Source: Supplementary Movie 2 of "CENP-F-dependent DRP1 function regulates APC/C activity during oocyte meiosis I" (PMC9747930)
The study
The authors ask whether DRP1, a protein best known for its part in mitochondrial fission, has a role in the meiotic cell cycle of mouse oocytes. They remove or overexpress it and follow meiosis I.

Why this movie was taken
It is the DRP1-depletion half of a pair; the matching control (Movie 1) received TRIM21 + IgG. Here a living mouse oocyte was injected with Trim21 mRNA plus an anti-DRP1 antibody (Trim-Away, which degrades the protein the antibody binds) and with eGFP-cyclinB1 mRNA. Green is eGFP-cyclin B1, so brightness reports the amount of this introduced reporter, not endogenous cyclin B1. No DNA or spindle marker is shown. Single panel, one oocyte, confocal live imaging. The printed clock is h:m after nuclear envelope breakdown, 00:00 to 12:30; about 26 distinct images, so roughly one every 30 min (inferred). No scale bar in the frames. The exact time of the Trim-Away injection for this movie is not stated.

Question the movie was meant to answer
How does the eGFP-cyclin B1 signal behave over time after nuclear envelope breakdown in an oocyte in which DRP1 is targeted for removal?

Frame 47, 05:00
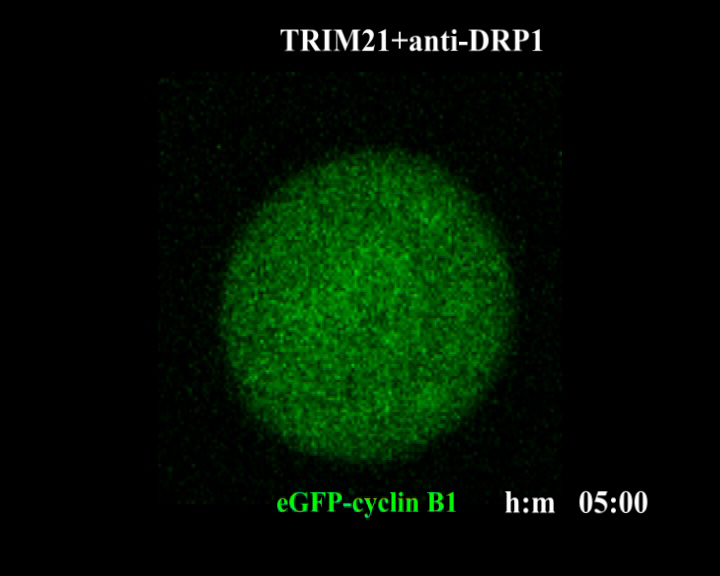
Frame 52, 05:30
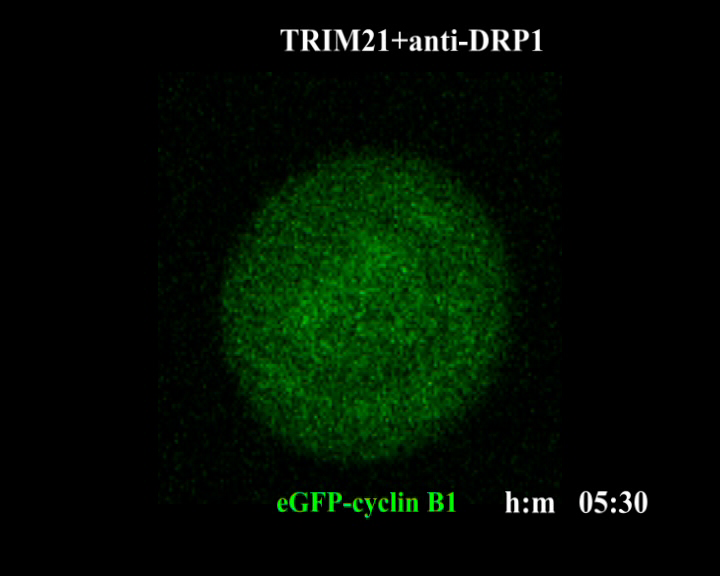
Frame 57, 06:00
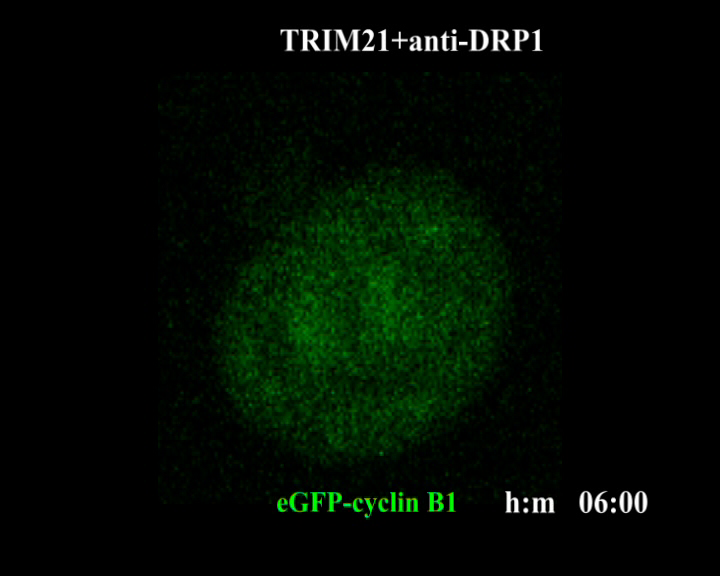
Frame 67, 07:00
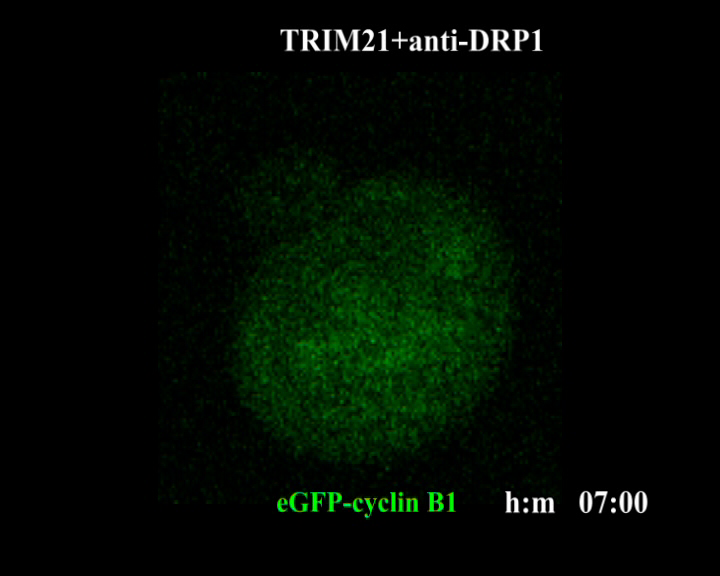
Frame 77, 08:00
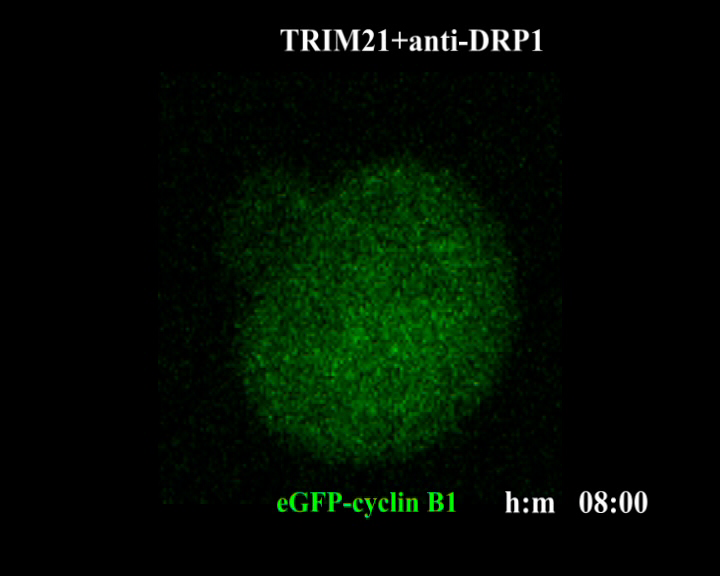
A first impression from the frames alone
Cyclin B1 loss and polar body formation come early with DRP1 targeted, with only about an hour between the clear fall and the lobe. Seen: reporter peaks around 04:00 to 04:30, is clearly down at 05:00, and a faint lobe lies outside a flattened margin by 06:00. From the notes: the matching control peaks about an hour later and shows its polar body about two hours later, and other mouse oocytes usually divide at 7 to 9 h. Inference: the interval from peak to division also shortens, so the oocyte may both start destruction earlier and complete it sooner. That points to weaker restraint of APC/C, perhaps through the checkpoint. Only one oocyte of each kind is shown.

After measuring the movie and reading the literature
Removing DRP1 makes egg division start early
In one mouse egg cell in which the protein DRP1 was targeted, a timing protein was destroyed and the first small daughter cell (polar body) appeared 1 to 2.5 hours earlier than in its single matched control, which is what the authors report; whether destruction also runs faster is not established.

No test of cause or mechanism can be made from these movies: there is one depleted cyclin B1 oocyte, no rescue, and no checkpoint or DNA marker. The test of a shorter fall that could be run in the securin pair came out against it.

The observation itself holds. In this DRP1-targeted oocyte the cyclin B1 reporter rises to 04:00, is 16% down at 05:00 and reaches its minimum, 38% of peak, at 06:30. A faint lobe outside a flattened margin is absent at 05:30 and present at 06:00. The signal later recovers, so the fall is not bleaching or lost focus, and nothing is saturated.

The one matched control is later at every landmark: peak 5.5 h, half-loss 7.07 h, minimum 8.5 h, lobe 8.0 to 8.5 h. One correction is needed. The control's first two different images both read 00:00, so its clock lags its images by about 30 min. The figure appears to label those images 30 min later, and its plot agrees. The movie clock therefore understates the difference. Two unmatched controls are also later, and the securin pair shows half-loss at 5.75 against 7.75 h.

The first reader also inferred that destruction finishes sooner once begun. In favour, this oocyte falls fastest of the four: 1.35 h against 1.61, 1.80 and 1.87 h, with steepest loss 0.41 of peak per hour against 0.32, 0.23 and 0.22. The paper's mean curves also look shorter. Against, the matched difference is a quarter hour at 30-min sampling, and securin falls more slowly in the depleted oocyte by a coarse measure. Peak-to-lobe is 2.0 h against 2.5 to 3.0 h, but one control changes shape two hours before its lobe can be seen. I read the result mainly as an earlier onset and leave the rate open.

The source paper reports the finding. Fig. 5d shows this oocyte, Fig. 5f plots three per arm, Fig. 5g does so for securin, and Fig. 4f,g gives earlier polar bodies in 115 and 104 depleted oocytes. The mechanism is also the authors' own: less MAD1 and MAD2, unchanged BUBR1, destruction despite nocodazole, APC2 binding. Early polar bodies after checkpoint weakening are established, as is early cyclin B1 loss when restraint is lifted. Faster sampling of many oocytes aligned at onset would settle the rate. Interest is low because this is the paper's headline.

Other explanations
1. Oocyte-to-oocyte variation. Three cyclin B1 controls have peaks from 5.5 to 8.0 h and lobes from about 8 to 11.5 h across experiments, and some IgG oocytes have a PB1 by 6 h (Fig. 4f,g). It could explain much of one oocyte's difference but not the population shift. About 15% as the sole cause here.
2. Faster destruction as a separate effect (about 20%). For: 10-90% fall 1.35 h against 1.61, 1.80, 1.87 h; steepest loss 0.41 against 0.32, 0.23, 0.22 per h; read by eye, the Fig. 5f means run peak to minimum in about 2.5 h against about 3 to 3.5 h. Against: the matched difference is 0.26 h at 30-min sampling, n=1; averaging unsynchronised oocytes can broaden the control mean; securin goes the other way and the Fig. 5g curves look parallel.
3. The shorter peak-to-lobe interval reflects lobe visibility (imaging plane, dim reporter). In Movie 5 the shape changes at 8.0 h but the lobe is visible only at 10.0 h. About 60% as a contributor to the interval, not to the early onset.
4. Clock zero later than true NEBD, or more reporter: Movie 2 begins at 0.72 of peak, Movie 1 at 0.62. NEBD itself is not visible to me. 10-15% as a contributor.
5. Bleaching, saturation or focus: rejected.

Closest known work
Nearest: PMC9747930 (source, opened): same oocyte, same result, same inference. Left over: only that onset and rate were not separated per oocyte in the passages read.
PMC6416240 (opened, passages): mouse oocyte cyclin B1 destruction begins in prometaphase and CDK1 falls in the last hour before PB1; cyclin B1 morpholino gave PB1 at 7 h 24 min against 8 h 05 min; reversine let cyclin B1 reporters be degraded. Same: early loss when restraint is lifted. Differs: no DRP1.
PMC5058671 (opened, passages): Zfp207 depletion gives precocious PB1 and escape from nocodazole arrest, and it cites the same for Bub1, Bub3, BubR1 and Mad2. Differs: another protein, no cyclin B1 imaging in the passages read.
PMC2765619 (opened, passages): Bub3 RNAi gives aneuploidy; no timing found in those passages.
PMC5454377 (abstract only): Mps1 inhibition and securin destruction. PMC7409671 (abstract only): DRP1 in porcine oocytes, mitochondria.

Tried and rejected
Bleaching, saturation and focus loss. Repeated images: each is held for about 5 frames, harmless. Whole core against a spindle-excluding annulus: same timing in Movies 1 and 2, but in Movie 5 the minimum moves from 9.0 to 8.0 h, so control minima are less sure than 50% times. Securin pair tested for a shorter fall: not shorter, but blended frames with a 15-min clock make it coarse. Lobe by threshold contour: works for Movie 2, weak in the noisier Movie 13. The first control measurement failed because the late rise exceeded the peak; redone with the first peak.

